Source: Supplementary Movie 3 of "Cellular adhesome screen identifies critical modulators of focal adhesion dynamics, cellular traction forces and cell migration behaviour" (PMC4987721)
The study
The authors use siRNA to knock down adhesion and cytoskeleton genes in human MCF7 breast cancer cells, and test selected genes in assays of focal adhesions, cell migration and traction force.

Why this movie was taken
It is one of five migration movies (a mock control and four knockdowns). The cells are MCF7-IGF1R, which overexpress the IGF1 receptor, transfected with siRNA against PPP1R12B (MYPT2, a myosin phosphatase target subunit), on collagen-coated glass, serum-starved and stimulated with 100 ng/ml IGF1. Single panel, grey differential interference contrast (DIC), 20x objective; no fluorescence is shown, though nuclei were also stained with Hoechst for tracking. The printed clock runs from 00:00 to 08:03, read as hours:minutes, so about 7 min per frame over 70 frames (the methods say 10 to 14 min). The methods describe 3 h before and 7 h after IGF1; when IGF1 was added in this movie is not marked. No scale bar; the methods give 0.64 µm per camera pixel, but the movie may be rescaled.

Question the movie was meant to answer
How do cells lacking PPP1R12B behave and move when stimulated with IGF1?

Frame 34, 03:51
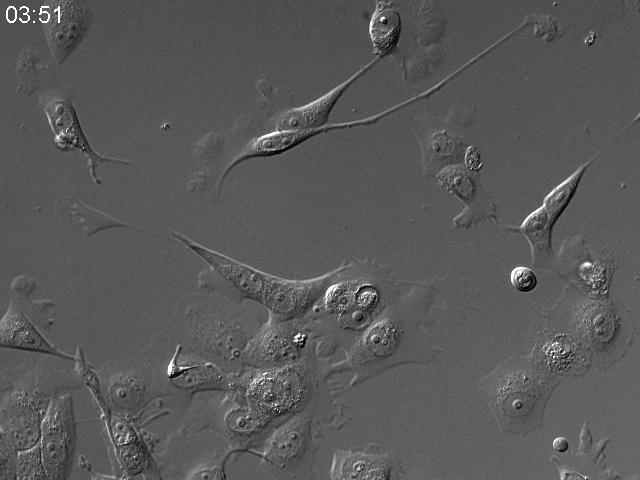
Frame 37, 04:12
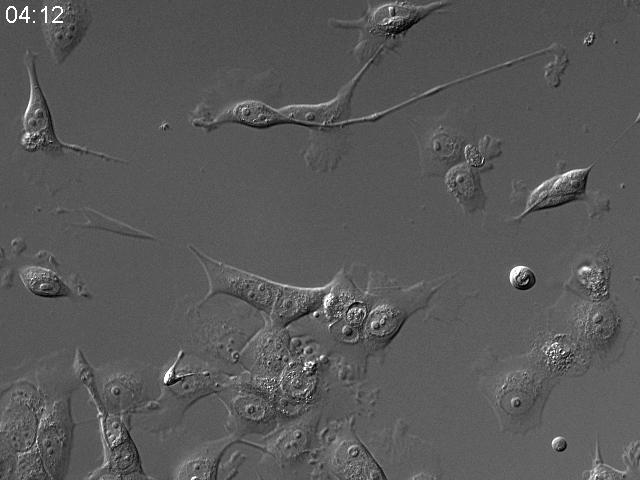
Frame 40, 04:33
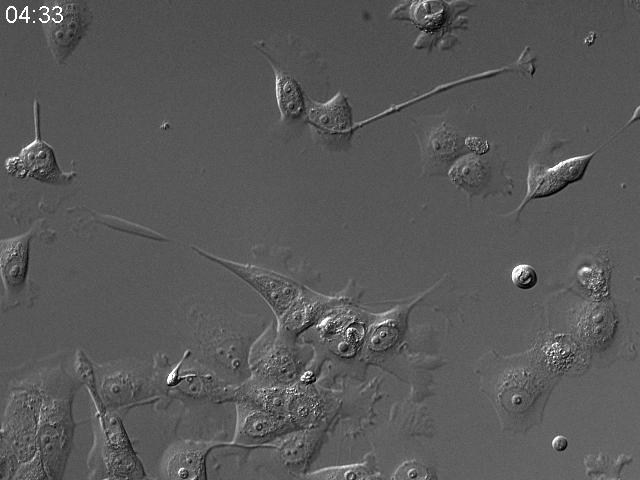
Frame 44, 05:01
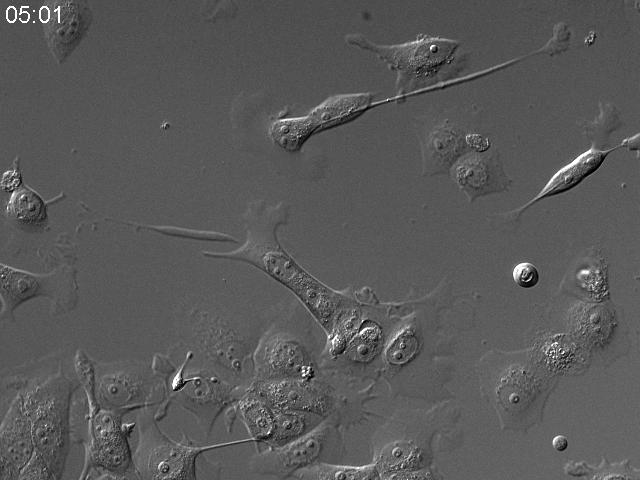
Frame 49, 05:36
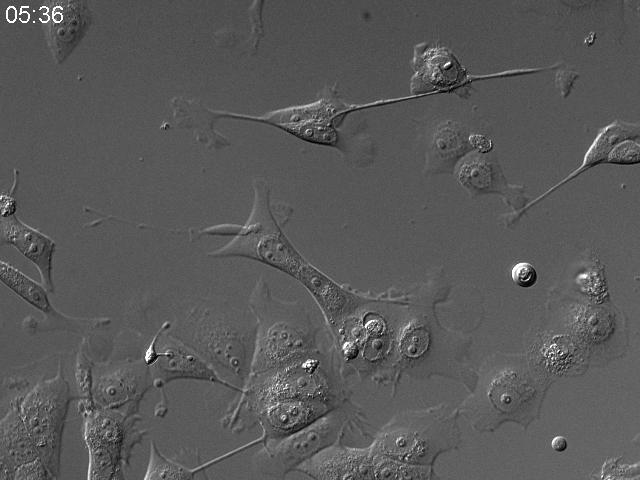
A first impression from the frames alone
A lamella without a nucleus becomes a separate-looking sheet, keeps its shape for over two hours and slides back to the cell. Seen: the left lamella lies at the end of a thinning strand (03:51), then appears apart from the cell as a pointed sheet (04:05). It moves to the front (05:01), ends in a knob on the margin (05:29), shortens to an oval (05:57), flattens to a flap on the flank (06:04) and is nearly gone by 06:46. It keeps a coherent outline and travels past the cell's first pointed tip, so a simple pull from that tip is unlikely. Known: cytoplasts and lamellar fragments without nuclei can stay contractile or crawl. Inference: either an unresolved strand reels home a stranded front, or a transiently autonomous fragment re-docks and is reabsorbed. Re-docking and resealing would be the unusual possibility. The notes describe a similar sheet in the mock control, so the knockdown is not needed.

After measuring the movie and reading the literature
Stranded cell front slides home, partly
In one cell here, and one cell in a second movie, a nucleus-free piece of the cell's front stranded on a thinning thread gathered into a spindle and went back to its cell; whether it ever truly detached or refused cannot be tested in these images.

Untested first: nothing in these DIC images can show whether membrane or cytoplasm was continuous, so detachment, tether and fusion are inferences.

What is seen, in 1 cell of this movie: a two-nucleus cell puts out a thin lamella. As the body pulls away, the link thins to a strand. At about 03:58-04:05 the strand drops out of sight and the nucleus-free lamella looks stranded. It folds into a spindle, waits, then moves towards the cell at about 15 px per frame (roughly 80 µm/h if the pixel is 0.64 µm) with no steady loss of area. It passes beside the cell's first pointed tip and meets a new lamella of the same cell. It then shortens from the rear, becomes a flap and is nearly gone by 06:46-06:53. The first reader's description is right. It missed a beaded trail and a thin film left on the glass: return was incomplete.

Was it ever separate? A line detector finds the strand at frames 33-35, none at 36, 38, 42 and 43, a line at 37, and borderline traces at 39-40. Of the 4 other migration movies opened, 1 shows the sequence again: in the TPM1 knockdown, 1 fan folds into a spindle and goes home. There a thread is detected at frames 22, 24, 25 and 28 but missed at 20 and 26. The simplest reading is a thread fading below detection, though a short real break at 26 is not excluded. So a missing line is weak evidence of separation, and this comparison is support, not proof, for a tether.

Evidence against a general rule: in the RAC2 movie one spindle on a visible thread respread and settled beside another cluster, not back home. Mock had sheets without confirmed return, and HIPK3 none in sampled frames. The claim is therefore 2 homing events in 2 of 5 movies.

The best account (about 65%) is a front still attached by an unresolved strand that contracts and is reeled or slides home. Passing the first tip counts against a pull from that tip alone. True separation and refusion stays possible at about 15%.

The source paper tracks nuclei; Fig. 4, the text read and the supplement passages do not mention such pieces. Abstracts describe moving lamellar fragments, packets on neurites and retraction of stray protrusions, none this recovery, but none of those papers was opened. Fast membrane imaging and photobleaching of the piece before contact would decide.

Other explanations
1. Detached, sealed fragment that goes home and refuses with its cell (about 15%). FOR: no line detected at 36, 38, 42, 43; passes the first tip; outline lost within the cell. AGAINST: a line at 37; the path follows the old strand; no leading lamella. Demonstrated in 0 of 2 homing events.
2. Detached piece sliding on a fibre left on the glass, with contact or overlap but no fusion (about 12%). FOR: trail remains on the glass; knob and flap keep sharp outlines at 46-58. AGAINST: outline gone by 60 with no piece of similar size left at that site.
3. The new lamella of the cell captures and drags it in (about 5% as sole cause; a likely late contributor). FOR: shortening from the rear starts after contact. AGAINST: motion began at 39-40, before contact.
4. Drift, repeated frames: excluded as the cause of the motion.
5. PPP1R12B-specific effect: not supported, since one TPM1 cell does the same; a change in frequency is untested with one movie per condition.

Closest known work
Opened: only the source paper PMC4987721; it has the same movies but no mention of fragments. No other paper was opened, so the novelty judgement rests on abstracts.
PMC5206284 (abstract): model of lamellipodial fragments, still or moving. Same: nucleus-free lamella as a unit. Differs: no return to parent.
PMC12341899 (abstract): migration of enucleated cells. Differs: not a piece returning to its cell.
PMC5741660 and PMC4805541 (abstracts): actin waves moving along neurites. Same: a packet travels on a thin process. Differs: neurons, outward travel.
PMC7842913 (abstract): failed rear retraction, dragging and fragmentation. Differs: bacterial effector; recovery not described in the abstract.
PMC7265309 (abstract): actomyosin retraction of distant protrusions. Differs: no apparent break.
PMC9950420 (abstract): swellings on retraction fibres; resembles only the beads left behind.
Left as possibly new: return of a stranded, nucleus-free tumour-cell front as a compact spindle, with part left behind (2 events). Eight searches found no such report, but several returned mainly off-topic papers, so this is weak evidence of absence.

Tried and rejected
A straight averaged profile across the gap failed its own positive controls (p=0.09 at frame 33, 0.06 at 34, where the strand can be seen) and was replaced by a best-path score that finds them. Under the rejected test frame 35 gave p=0.99, 37 0.044 and 43 0.023, so the two tests disagree at 35 and 43. Averaging frames 36-39 showed no strand, but the tips move and blur it. Segmentation failed at frame 44 (merged with cells) and was not used. The TPM1 test used both edge polarities, the main test one, so their p values are not strictly matched. Gap endpoints were placed by hand and many frames tested without correction; p near 0.03 is weak. TPM1 speeds came from hand-read points and are not used. A free fan at the lower right enters and leaves at the frame edge, so its connection cannot be judged.

